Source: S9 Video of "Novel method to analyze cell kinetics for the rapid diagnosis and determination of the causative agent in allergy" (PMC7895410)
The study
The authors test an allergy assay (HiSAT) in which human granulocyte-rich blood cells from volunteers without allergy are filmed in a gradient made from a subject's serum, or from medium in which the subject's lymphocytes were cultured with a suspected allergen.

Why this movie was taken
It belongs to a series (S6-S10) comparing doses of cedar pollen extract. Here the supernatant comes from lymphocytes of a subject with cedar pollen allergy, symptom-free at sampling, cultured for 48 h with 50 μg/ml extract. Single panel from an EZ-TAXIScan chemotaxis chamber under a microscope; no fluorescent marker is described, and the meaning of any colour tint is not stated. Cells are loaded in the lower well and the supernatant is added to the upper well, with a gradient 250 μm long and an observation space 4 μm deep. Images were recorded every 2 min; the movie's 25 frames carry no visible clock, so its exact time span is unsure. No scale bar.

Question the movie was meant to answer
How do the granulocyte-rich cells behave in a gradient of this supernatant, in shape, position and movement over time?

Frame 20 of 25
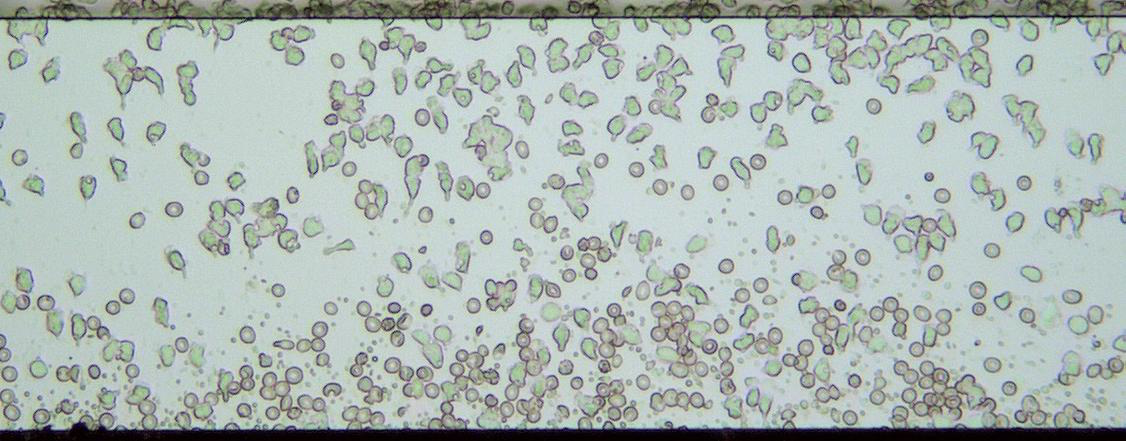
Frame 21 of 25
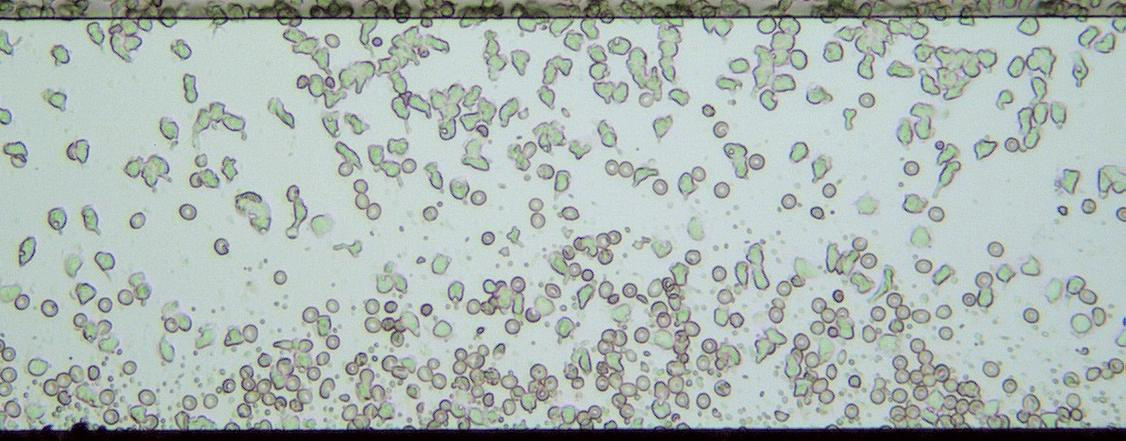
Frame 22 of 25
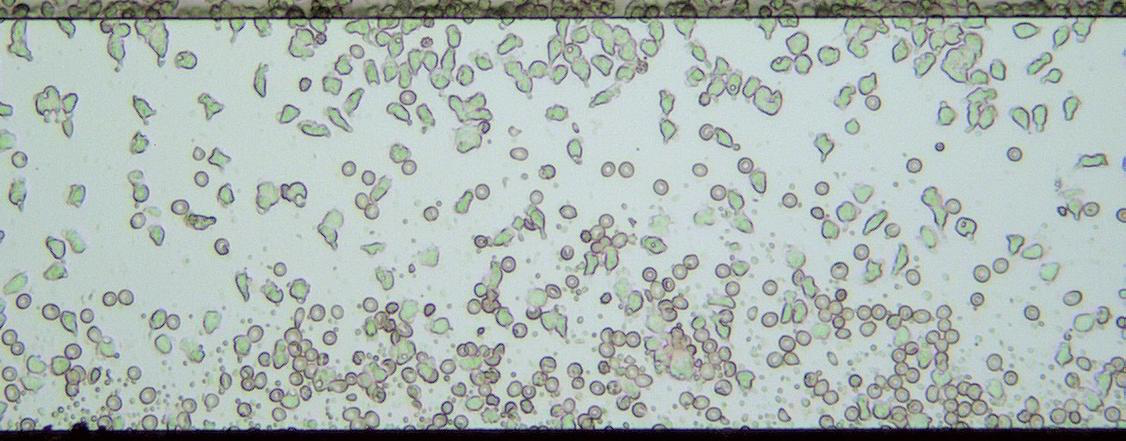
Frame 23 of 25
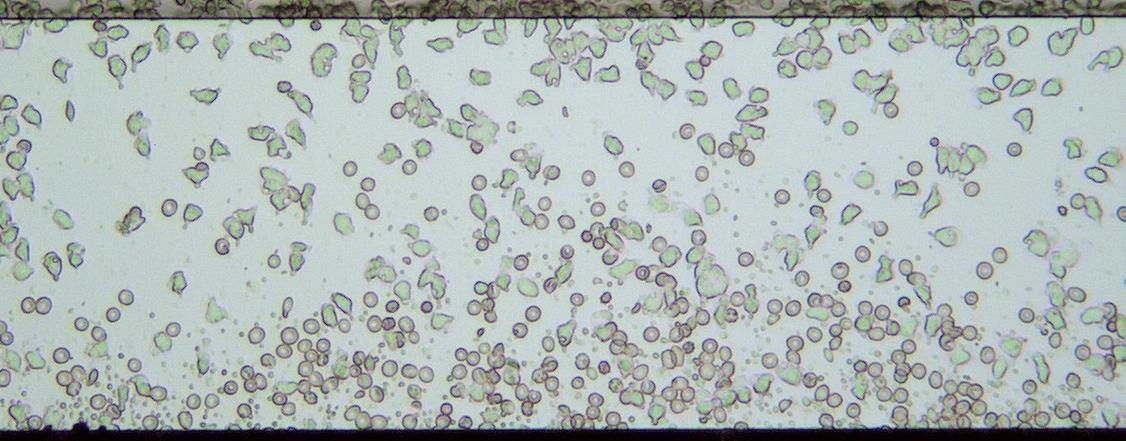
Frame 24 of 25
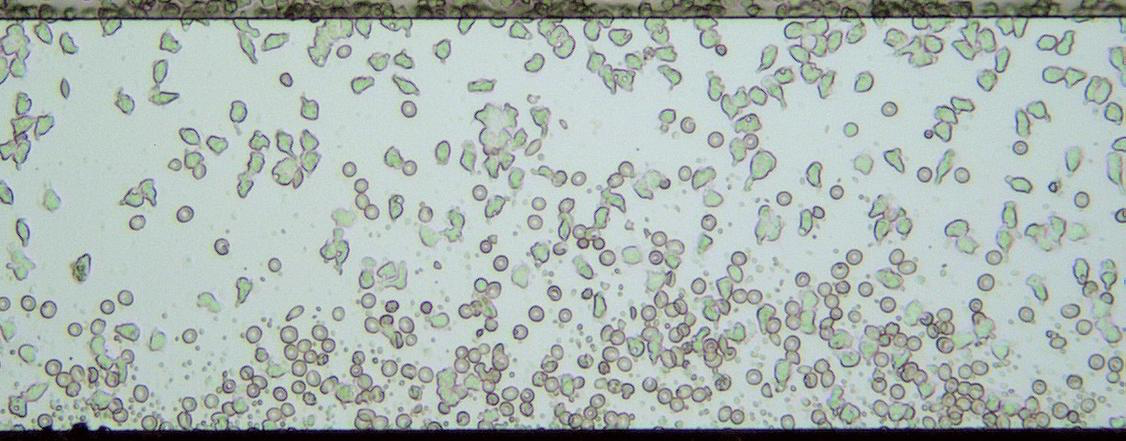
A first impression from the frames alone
A dark, granular granulocyte reverses and crawls back down the gradient. Seen: a cell distinguished by dark, grainy contents lingers in mid-channel, crosses sideways through open space (frames 22-23), then moves back toward the loading well (frames 24-25) while red cells nearby do not drift. Per-interval steps are comparable to those of climbing cells. Inference: its motor works but its guidance differs, as in an eosinophil, a cell loaded with ingested material, or reverse migration. Matching across intervals depends on its unusual look, which makes it better than average.

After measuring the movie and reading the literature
One dark white blood cell turns back downhill
In a film of white blood cells crawling toward an attractant, a single cell with dark grainy contents climbs part of the way, stalls for several frames, crosses sideways and then loses about half its climb; whether ordinary cells do the same could not be measured.

First, what could not be tested. Saying that this cell's guidance differs needs a reversal rate for ordinary granulocytes, a cell-type marker and shorter intervals. The film offers none. Linking ordinary cells gave six late links, three of them downward; they are unreliable but do not favour a special cell. An automatic polarity measure failed its own check.

What is seen concerns one cell in one movie. A crawling cell with a coarse dark interior can be followed over frames 12-25. By interior darkness it ranks first among granulocyte-tinted objects in 10 of 14 frames, including all four frames 22-25, and never below seventh. The score was chosen after seeing the cell, and a cruder one separated it poorly. The weak stretch is frames 16-21, in a knot of granulocytes.

It climbs about 80 µm in three intervals, dwells from frame 15 to 20 at 4-9 µm per interval, then leaves in steps of 11-43 µm. Net from frame 20 to 25 it goes about 119 µm left and 50 µm down, losing about half its climb, but only two of five exit intervals are clearly downward. The walls do not shift and the one reliably tracked red cell, close by in frames 21-22, stays put. Some red cells beside its last position do change place between frames 24 and 25.

That its motor works is therefore well supported; that its guidance is different is not shown. The path fits wandering after a stall better than repulsion. Other cells apparently kept reaching the top rim until frame 24, then the filling flattened, so a vanished gradient is unlikely except perhaps at the very end.

Its identity is open. Only one such cell was found among several hundred, where eosinophils should number several, so a phagocyte with a dark load is slightly preferred; no uptake was seen. None was found in four other movies inspected, with a weak search.

The source passages read and Fig 4 do not report it. Fig 4A matches frames 3 and 13, suggesting 4 min per frame, so the plotted 40-minute paths would end before the return. Reverse migration of human neutrophils in confined gradients is known, and ingestion alone need not spoil guidance in this apparatus. What remains is a well-identified single-cell anecdote. Useful next: 20-30 s imaging, an eosinophil marker, and reversal counts in ordinary cells.

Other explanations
MOTION. 1. Guidance altered by cell type or cargo (about 12%): untested; 1 cell; the few ordinary links do not support it. 2. True chemorepulsion or programmed reverse migration (about 7%): for, the granular end leads down-left and a tapered end trails in frames 22-24 by eye; against, 2 of 5 downward intervals. 3. Wrong linking (about 8% for frames 22-25, about 20% for the full track): against, rank 1 in 4 of 4 return frames; for, rank 7 in frame 21 and crowding at 16-21. 4. Passive carriage by flow or neighbours (about 3%): against, walls and 1 reliable red cell; for, some red cells change place near the last position. 5. Collapsed gradient: unlikely to frame 24 from rim filling, open for 24-25, where filling stalls.
LOOK. 1. Eosinophil (about 20%): they sediment with the granulocyte layer; but normally 1-5% of granulocytes, so several would be expected and 1 was found; no marker. 2. Basophil or monocyte (about 10%). 3. Undetermined, including damaged or dying cell or stuck debris (about 30%).

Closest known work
Nearest, PMC8653704 (opened, passages): review of microfluidic neutrophil forward and reverse migration. Human neutrophils turn back after initial migration (most strongly with lipoxin A4), and reverse migration is more frequent in IL-8 gradients under confinement. Same: human granulocytes turning back in a confined attractant gradient. Differs: populations, defined attractants. It reports retrotaxis stopping once a neutrophil meets a phagocytosable target, which goes against 'loaded cells reverse'.
PMC9630475 (opened, passages): EZ-TAXIScan of human neutrophils; live H. pylori impairs speed and direction, killed bacteria and F. tularensis did not impair migration to fMLF. Same apparatus; ingestion alone need not spoil guidance.
PMC5507070 (opened, almost nothing relevant returned): related by topic.
PMC3897492 (abstract only): neutrophil oscillation between opposing attractants. PMC4898827 (abstract only): human eosinophil chemotaxis to IL-5.
Left as new: only one documented path of one dark granular cell in this supernatant; no new kind of behaviour.

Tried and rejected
Green-speck score: target first in only 3 of 14 frames and not found in frame 21; replaced. Unique-neighbour linking (45 px window): main frames 18-24, 6 links, 3 down and 1 up by >10 µm; S8 frames 12-24, 27 links, 22% down and 30% up; S7 frames 12-24, 155 links, 3% down and 15% up. Medians are near zero in most sets, including main frames 2-7 where cells plainly climb, so it misses climbing cells and cannot serve as a base rate. Automated tail polarity: 42 down against 41 up in main frames 5-8, where down should dominate; failed and unused. Uptake of black wall debris: dark pixels 75-90 in frames 5-25 (61 in frame 1), no loss. Cell before frame 12: not found by eye in frames 5-11. Other movies: no clear counterpart in 4 inspected.

